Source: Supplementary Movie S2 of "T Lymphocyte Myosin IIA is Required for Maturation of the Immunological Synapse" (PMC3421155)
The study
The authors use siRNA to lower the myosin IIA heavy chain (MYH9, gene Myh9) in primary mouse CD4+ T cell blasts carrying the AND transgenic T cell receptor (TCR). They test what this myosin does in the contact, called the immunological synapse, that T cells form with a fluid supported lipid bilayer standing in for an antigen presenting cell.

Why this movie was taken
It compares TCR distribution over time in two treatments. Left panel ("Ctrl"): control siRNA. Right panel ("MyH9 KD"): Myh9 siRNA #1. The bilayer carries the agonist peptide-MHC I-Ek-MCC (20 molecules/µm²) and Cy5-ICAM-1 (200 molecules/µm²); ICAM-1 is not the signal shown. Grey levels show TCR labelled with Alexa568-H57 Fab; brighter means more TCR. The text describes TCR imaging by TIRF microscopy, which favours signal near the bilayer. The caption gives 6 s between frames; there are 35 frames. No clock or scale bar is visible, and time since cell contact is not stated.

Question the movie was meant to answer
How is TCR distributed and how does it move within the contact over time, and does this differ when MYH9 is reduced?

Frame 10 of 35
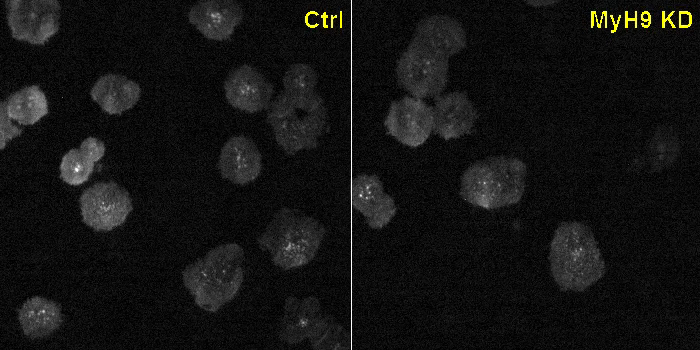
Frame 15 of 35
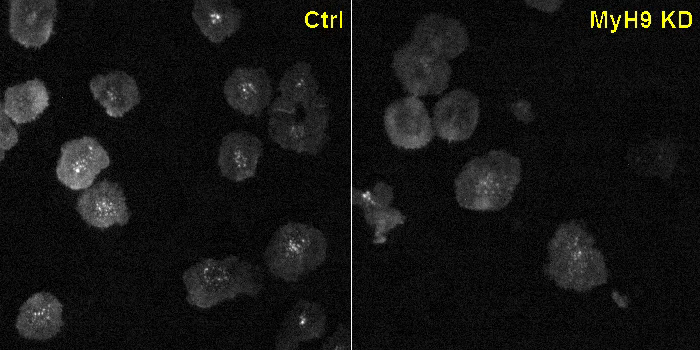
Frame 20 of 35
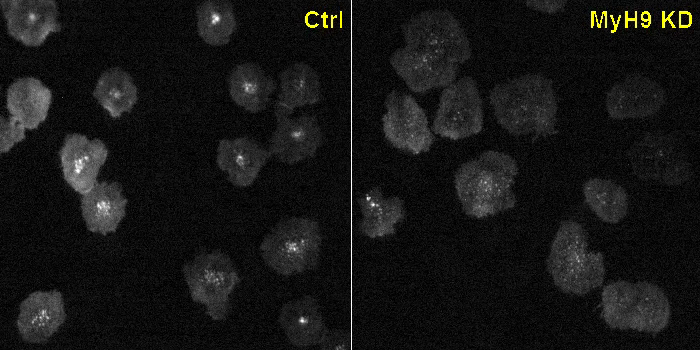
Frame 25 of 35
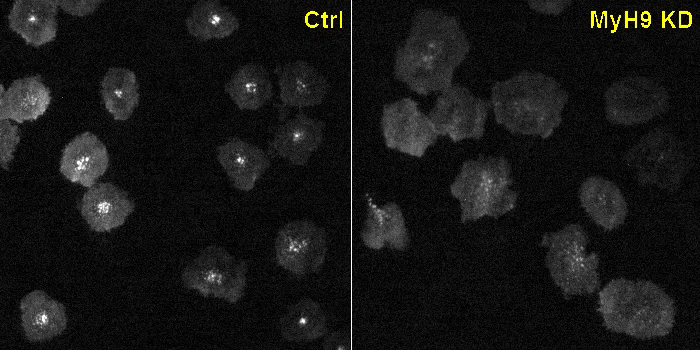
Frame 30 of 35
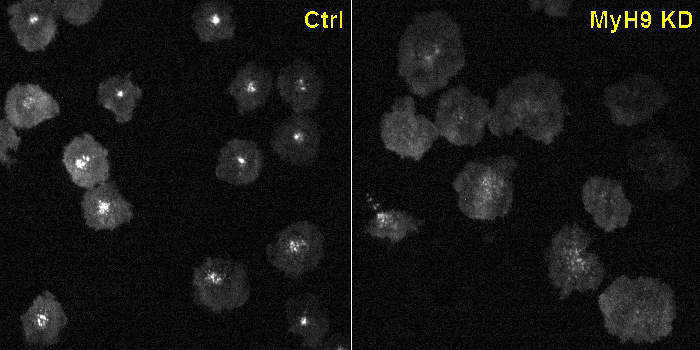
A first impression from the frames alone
A knockdown cell walks out of its own synapse, and the TCR dots it leaves stay fixed on a supposedly fluid bilayer. Seen: the cell pushes a lobe out on one side (frame 7), shifts that way, and from about frame 20 a row of separate TCR dots trails from its rear. The dots hold nearly the same places to frame 35 while the body retracts, and the remaining bright clusters stay on the side facing the tail. Known: migrating T cells can leave TCR-rich vesicles on such bilayers, and myosin II tension helps keep a synapse symmetric. Less expected: dots released from actin and dynein should drift if they were bound only to mobile pMHC. Their fixity suggests many bonds per dot, a thin membrane strand still holding them in line, or immobile ligand patches. Low myosin IIA may weaken rear retraction so that bound clusters are torn off rather than carried along, but this is one cell.

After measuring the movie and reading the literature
Departing T cell leaves receptor dots behind
One myosin-depleted T cell (1 of about 12 in view) crawled off its original contact, took most of its bright receptor clumps along and left a few dots that mostly stayed put, a behaviour already described for migrating T cells without myosin loss.

What is missing comes first. The movie has no membrane label, no photobleaching and no control cell seen leaving its contact, so neither the nature of the dots nor a role for myosin can be tested. The case is one cell of about twelve knockdown cells; none of about fourteen whole control cells does it.

A T cell that stops on antigen gathers engaged receptors at the centre of its contact. If it breaks symmetry and crawls away, that material must be taken along or left. This cell does both. In frames 1-10 it sits at the left edge of the knockdown panel with several steady receptor clusters. It puts out a lobe at frame 7, and its body travels about 41 pixels by the end. Between frames 11 and 17 the rear and left clusters collapse together near the site of an earlier one, and barely move from frame 17 to 23 although the cell still touches them. Then they split: some receptor moves on with the cell and some is left clear of it, from frames 22-24. About 35-40% of the bright signal is left; 60% stays at the cell's rear.

The two best-resolved dots then hold position to about half a pixel for a minute, and the one measured does not fade. A third hops four to five pixels in the last step, so "fixed" is not true of all.

Walking out is what the paper reports for knockdown cells (Fig. 2D; Movie S1), and blocking myosin II brings on early polarisation in later work. The trail is not in the source text found or the figures opened. It is known elsewhere: T cells with no myosin knockdown leave TCR-positive vesicle trails as they become motile, partly dragged as they are left, and moving T cells on pMHC/ICAM-1 bilayers leave TCR-bearing particles.

Why the dots stay is open. Many bonds per particle is the simplest reading (inference). Near-stillness before release also suits a local anchor in the bilayer. A fit found no strand between two dots, though a dim one would escape it.

The proposed tearing through weak rear retraction is unsupported. One in twelve against none in fourteen is no difference, and controls had no chance to leave a trail. The useful comparison is receptor left per cell in control, knockdown and rescued cells that have all broken symmetry. The finding is real in outline, seen once, and of a known kind.

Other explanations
1. Dots held on a thin membrane strand. Test run: joint Gaussian fit of dots, residual in the A-B gap -1.9, -2.6, +9.5, +6.1 in frames 32-35 with residual s.d. 8.5-9.4: no strand detected, and a dim one not excluded. The averaged gap was slightly above background (minimum ~14 A-B, ~20 B-cell, against 10±3), which blur can explain. For: ICAM-1 tails in S1. Against: C hops while A stays. About 25% as a contributor, not exclusive of the main explanation.
2. Immobile ligand or bilayer patches. For: deposits nearly stationary under the cell for ~6 frames before release, close to an early cluster site; mobility not measured. Against: other clusters slid several px to that site and onward; control clusters centralise. About 20%.
3. MYH9 loss causes shedding by weak rear retraction. For: the only case is a knockdown cell; de-adhesion defects are cited by the paper. Against: 1/12 versus 0/14 is no evidence, and no control was seen leaving its site, so controls had no chance; published trails need no MYH9 loss. About 15% for an effect beyond triggering motility.
4. Artefact or damaged cell. Dots are followed from the cell's own clusters and hot pixels excluded; but the cell is cut by the panel edge early on and viability is unknown. About 5%.

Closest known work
Nearest: PMC6748831 (Saliba 2019, opened): TCR-ligand-positive ectosome trails left by kinapses on supported bilayers, partly dragged as left, puncta tethered. Same sequence; differs in human cells, anti-CD3 Fab, no myosin perturbation. 
PMC6128830 (Kim 2018, opened): OTII cells on pMHC/ICAM-1 bilayers leave TCR+ particles, more in kinapse than synapse; reduced without ICAM-1. No MYH9 knockdown. 
PMC7049817 (Kumari 2020, opened): blebbistatin causes premature polarisation; no trail in passages read. 
PMC7614748 (opened): TCR shed in ectosomes at the synapse. 
PMC3275606 (Yu 2012, opened): blebbistatin slows TCR transport; no trail found. 
PMC3949170 (Choudhuri 2014): not available, known only through Saliba's citations. 
Left as new: only that one such trail is visible in one MYH9-knockdown cell, with dot mobility measured for about one minute.

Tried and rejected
My first claim that pieces stop on release is withdrawn: they had nearly stopped under the cell. Other trails: none by the detector, which misses dim dots. Faint TCR-level signal below another knockdown cell near (485,235) in frame 35 is not a set of compact dots and was not pursued. Strand test: no strand detected. Automatic in/out mask signal was unstable and replaced by fixed apertures. Automatic cluster linking merged tracks and is used only for frames before the jump. Per-cell offsets are not used. No repeated frames: frame differences 8.6-10.0.

